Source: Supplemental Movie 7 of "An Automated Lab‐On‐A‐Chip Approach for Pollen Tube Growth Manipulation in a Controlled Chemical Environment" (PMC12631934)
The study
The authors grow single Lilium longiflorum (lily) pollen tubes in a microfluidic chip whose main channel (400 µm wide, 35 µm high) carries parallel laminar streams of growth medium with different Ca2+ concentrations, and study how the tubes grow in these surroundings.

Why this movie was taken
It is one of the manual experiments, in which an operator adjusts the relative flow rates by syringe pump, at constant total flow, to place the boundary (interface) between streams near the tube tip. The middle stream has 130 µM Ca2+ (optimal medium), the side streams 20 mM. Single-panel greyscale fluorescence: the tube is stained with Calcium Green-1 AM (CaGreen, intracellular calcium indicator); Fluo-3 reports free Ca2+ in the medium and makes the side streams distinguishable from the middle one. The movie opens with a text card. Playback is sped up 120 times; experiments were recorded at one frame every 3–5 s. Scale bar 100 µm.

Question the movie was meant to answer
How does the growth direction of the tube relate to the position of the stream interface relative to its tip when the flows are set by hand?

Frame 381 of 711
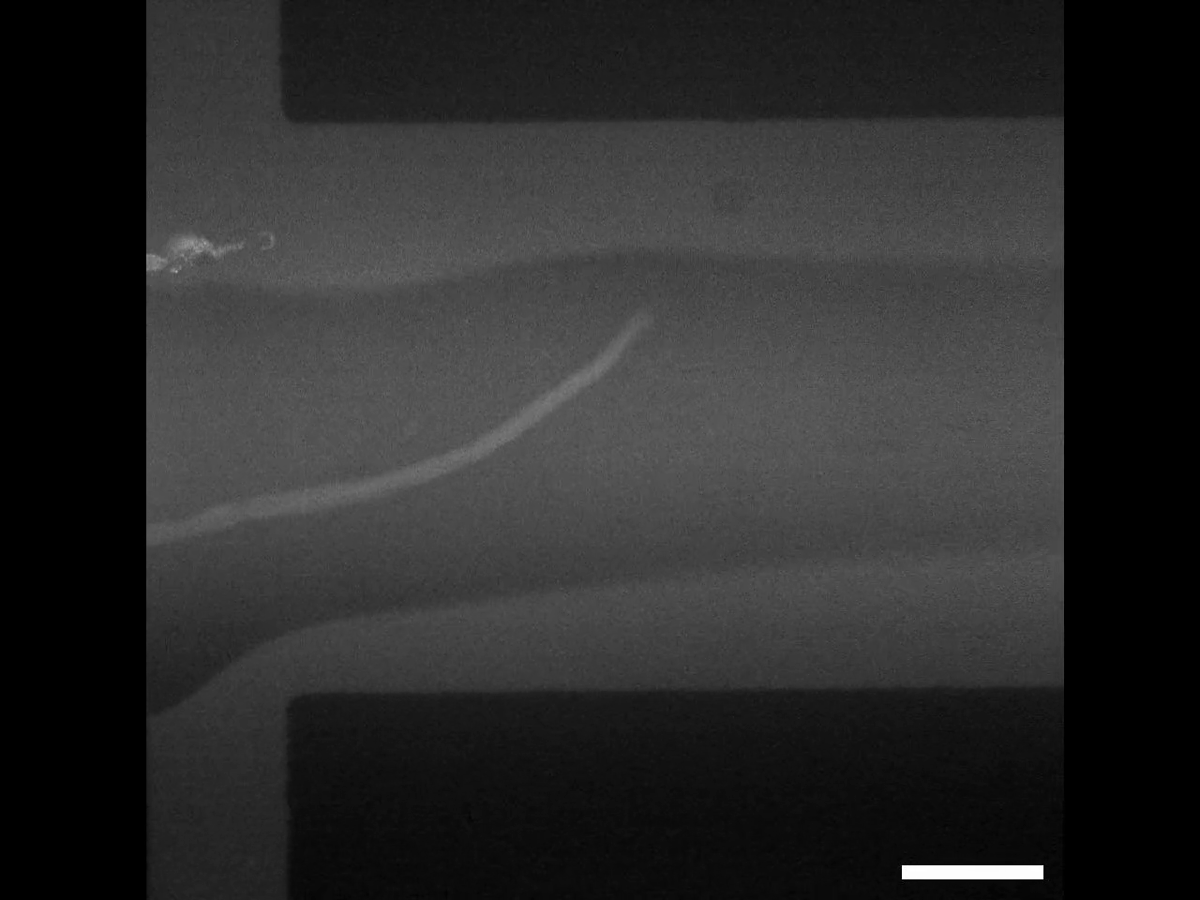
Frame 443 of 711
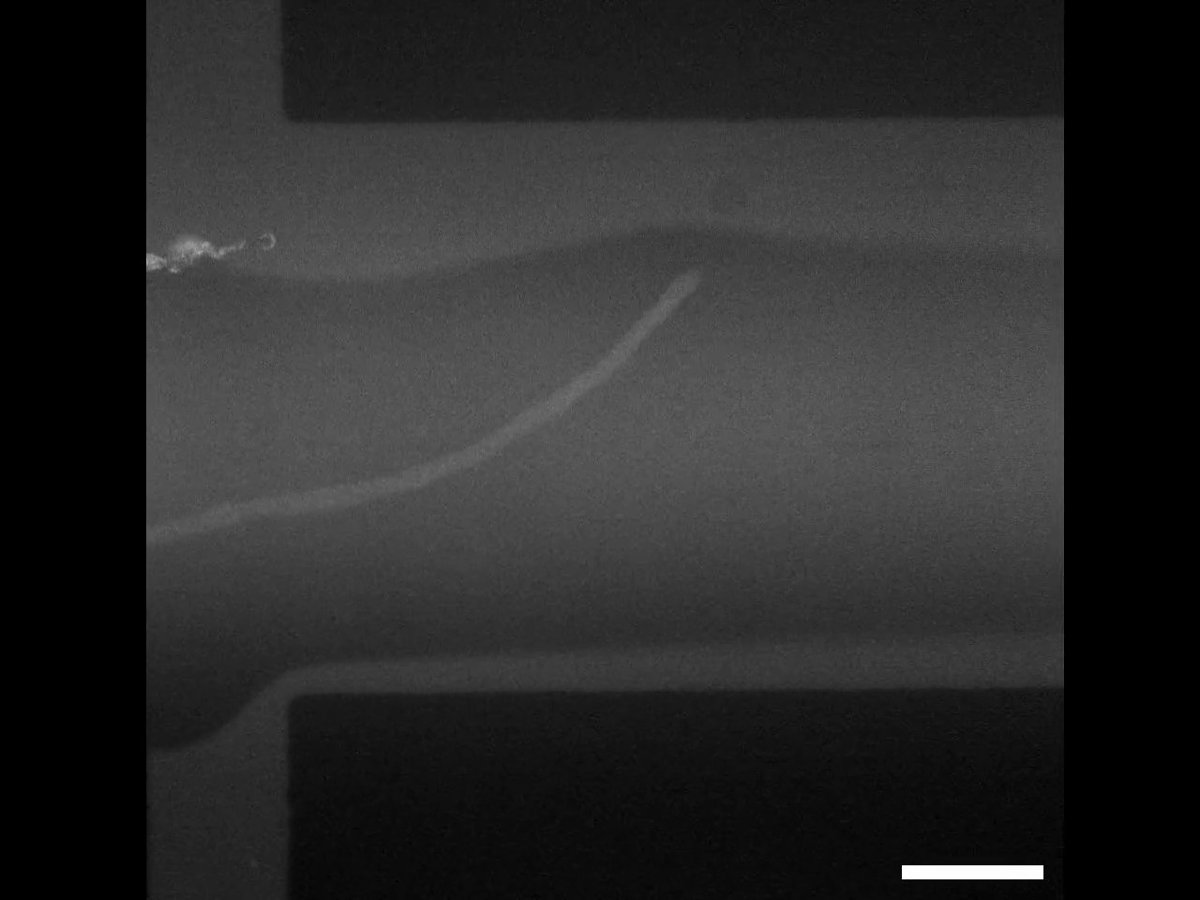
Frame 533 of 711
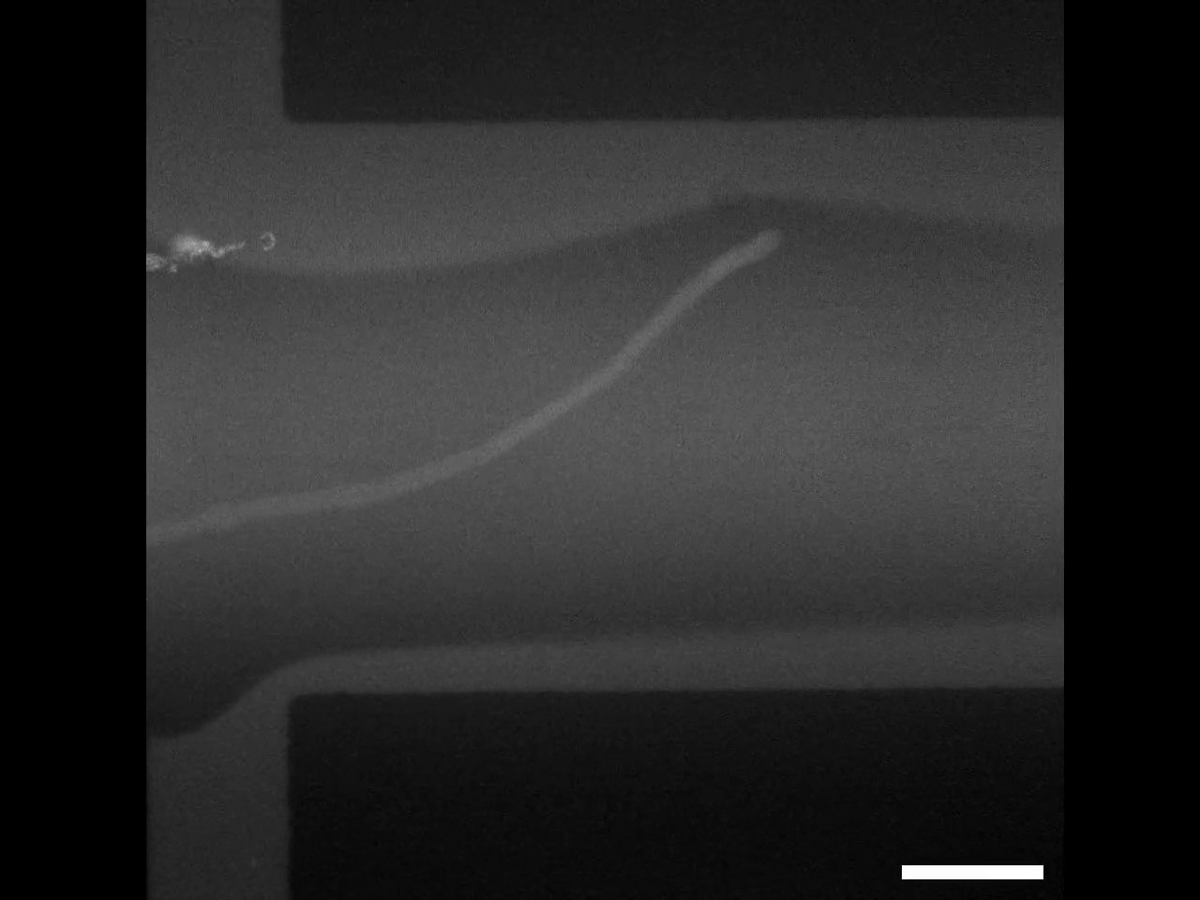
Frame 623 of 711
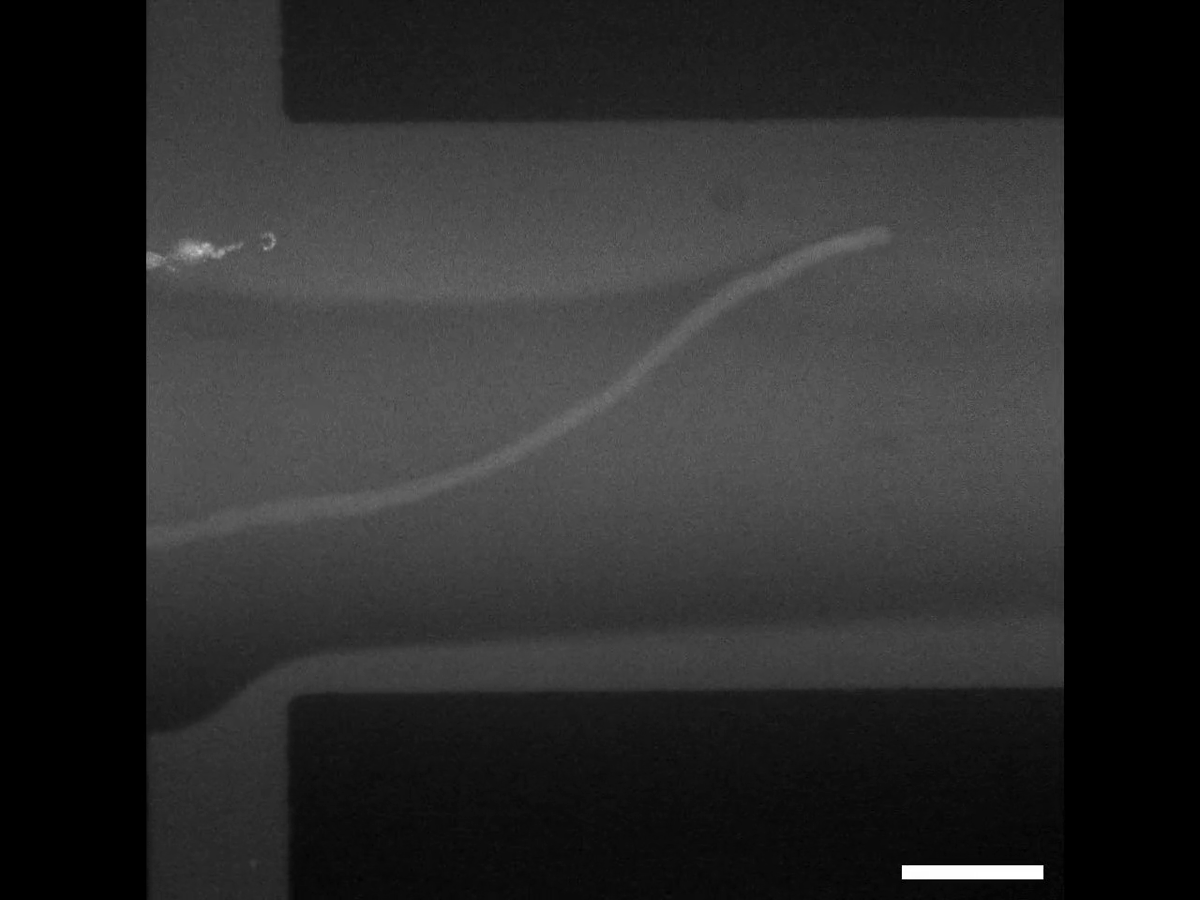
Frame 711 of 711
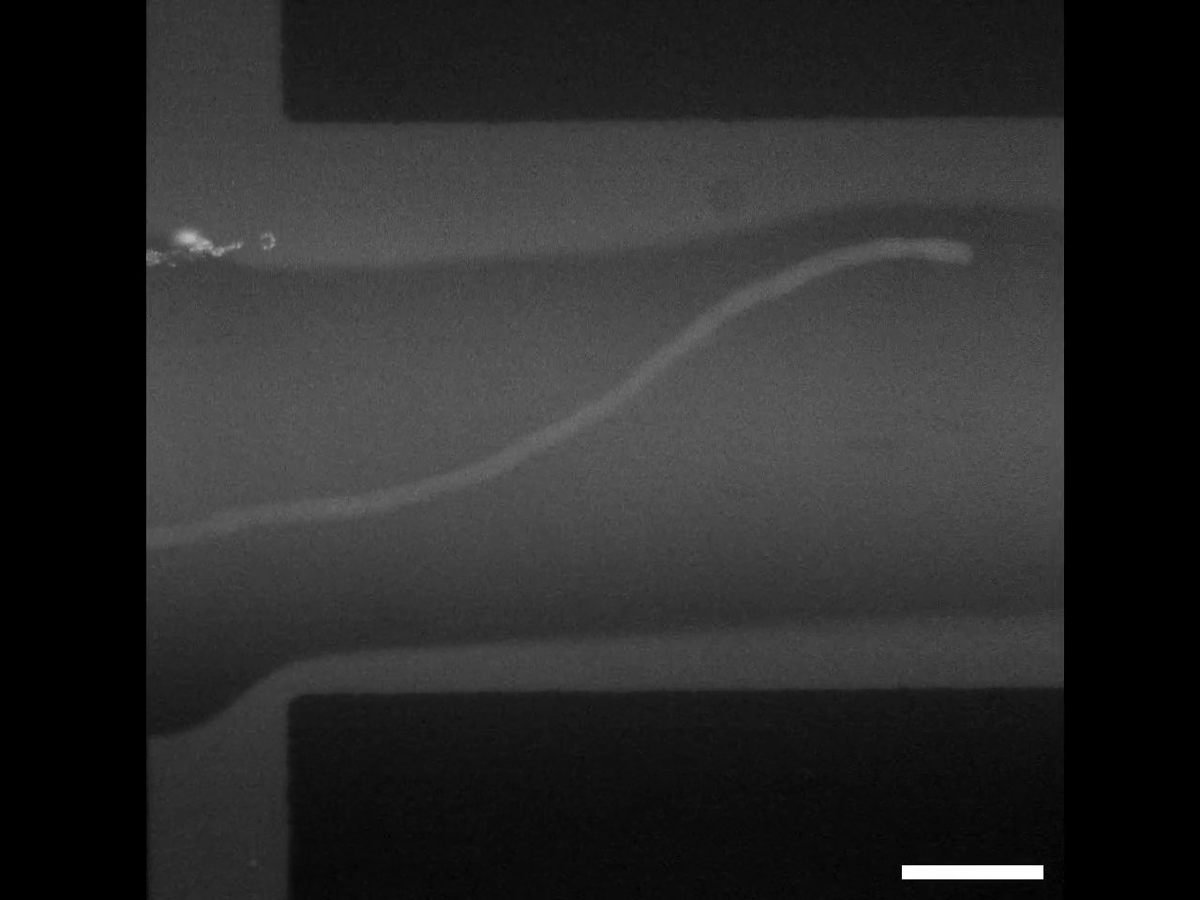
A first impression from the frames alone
Whole-dome exposure slows elongation reversibly while turning continues. Seen: the advance falls from about 12 to 5-6 µm/min when high-Ca2+ medium covers the dome. It returns to about 12 within a minute or so of release, without bursting. The heading meanwhile keeps rotating, from about 10° toward the boundary to about 10° away, during both slow and recovered growth. Inference: elongation rate and steering may be partly separable. Wall stiffening by Ca2+-pectin cross-linking or disturbed Ca2+ entry could set the rate, while an already displaced secretion zone keeps steering. The fast recovery is notable because wall cross-linked during exposure is not immediately removed; it may be outpaced by new soft wall at the apex.

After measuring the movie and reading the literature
Calcium-rich bath coincides with pollen tube slowing
In one event in one lily pollen tube, growth slowed to about half speed while calcium-rich liquid covered the tip, and turning became too small to measure; both resumed soon after the liquid moved away.

What is missing comes first. This is one event in one tube. There is no matched control (equal Ca2+ or equal osmolarity) on this tube, no second pulse, and my test of whether a brighter medium biases the tracker was too noisy to decide. None of the five other movies opened has a clean immersion and release.

A pollen tube grows only at its dome, so bathing the dome in bad medium should affect how fast it extends and where it heads. Near the end of Movie 7 the 20 mM Ca2+ stream sweeps over the dome. Medium on both flanks and ahead brightens at frames 613-653, with a partial gap near 637.

The slowing is seen. Length along the centreline grew at 11.3 µm/min before, 5.4 during frames 621-653 and 1.6 at 637-653, then 11.8-12.0 after release. Three tip thresholds agree on the late stall, less well on the early part. The tip stays bright, and no sudden catch-up follows, as would be expected after a tracking lag like the one at 325-365.

Several measurements cut the other way. A slow window (5.6) came before immersion, just after the flow jump; the first immersed frames were not slow (12.9); and an unexposed dip to about 7 at 461-500 is unexplained. A large stream shift without immersion at 375-381 was followed by normal growth, which favours the medium over the shift, but only once.

The claim that turning continued does not hold. Against the tube's own shank the tip bent 2-3° while immersed, within noise, and about 16° in the four minutes after release. Much of the earlier bend predates the immersion. Turning thus fell along with growth, and nothing here shows speed and steering to be separate. Less new wall, and similar medium on both flanks, would suffice; the paper's simulation has the lateral difference vanish away from the interface.

The cause is inferred. I put Ca2+ itself at about 55%, with a flow or osmotic effect and natural fluctuation as the main rivals. Wall cross-linking is untested.

The paper's figures that show its manual experiments, and S9, which shows this one, give direction and angle, not speed. Reversible slowing of lily tubes is known with cyanide (PMC5371762); only the local Ca2+ pulse is left as new, and a 2003 lily study of extracellular calcium was not opened. A worthwhile test is repeated pulses of 20 mM Ca2+, Mg2+ and equal-osmolarity medium on one tube.

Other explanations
1. Flow, mechanical or osmotic effect of the stream shift. For: the flow change moved the tube (tip y 213 to 231 px, frames 589-605), the 603-613 window was already slow, and 20 mM salt may add osmoles. Against: after the large shift at 375-381 without immersion, 381-461 gives about 11.7 µm/min (from 401-461: 11.5-12.1), though the tracker was unreliable just before it; equal-Ca2+ controls in S13 kept growing straight, but their rates are not plotted. Likelihood 0.22.
2. Natural fluctuation. For: the unexposed 7.0 window at 461-500. Against: immersed dip is the lowest and matches the brightness pulse; lily oscillation period averages 39 s (abstract of PMC6092427). Likelihood 0.15.
3. Tracking or focus artefact. For: one is real at 325-365, and the brightening test was too noisy to exclude bias. Against: bright tip, three thresholds agree at 637-657, no catch-up jump. Likelihood 0.08.
4. Speed and steering separable (first reader). Against: shank-relative heading is nearly flat while slowed. Not strictly excluded, since bending is measured behind the tip. Likelihood under 0.05.

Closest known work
PMC5371762 (opened, passages), nearest opened: lily tubes slow under cyanide and fully recover after wash-out. Same reversible course; different agent (energy block), whole cell bathed. What is left as new is only the agent and place: a minutes-long local Ca2+ pulse at the dome, seen once.
PMC12631934 (source, opened): same tube and chip; turning, not speed.
PMC4127481 (opened, passages): model; states raised extracellular Ca2+ decreases growth oscillation amplitude, citing Messerli and Robinson 2003; no brief local pulse.
Holdaway-Clarke 2003, 'Effect of extracellular calcium, pH and borate on growth oscillations in Lilium formosanum' (seen only as a reference): by title the most direct precedent; not opened, so novelty against it is untested.
PMC5698331 (abstract only): steering and tip growth share one exocytosis network.
PMC5627395 (abstract only): spermine temporarily blocks pear tube growth.
PMC6092427 (abstract only): lily oscillation period.
That high external Ca2+ inhibits pollen tube growth is recalled knowledge, not tested here.

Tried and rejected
Plain tip x,y advance: rejected because flow pushes the tube sideways; arc length used. The 325-375 slow-then-fast episode: rejected as biology, dim tip and tracker lag. Frames 597-602: dropped, collapsed contrast at the flow jump. Synthetic brightening: inconclusive, SD 5 px. Movie 6 as a repeat: rejected, stuck particle and unclear immersion. The 603-613 rate (5.6) follows the flow jump; it is not explained and is counted against the Ca2+ reading. The 461-500 dip was not examined further.

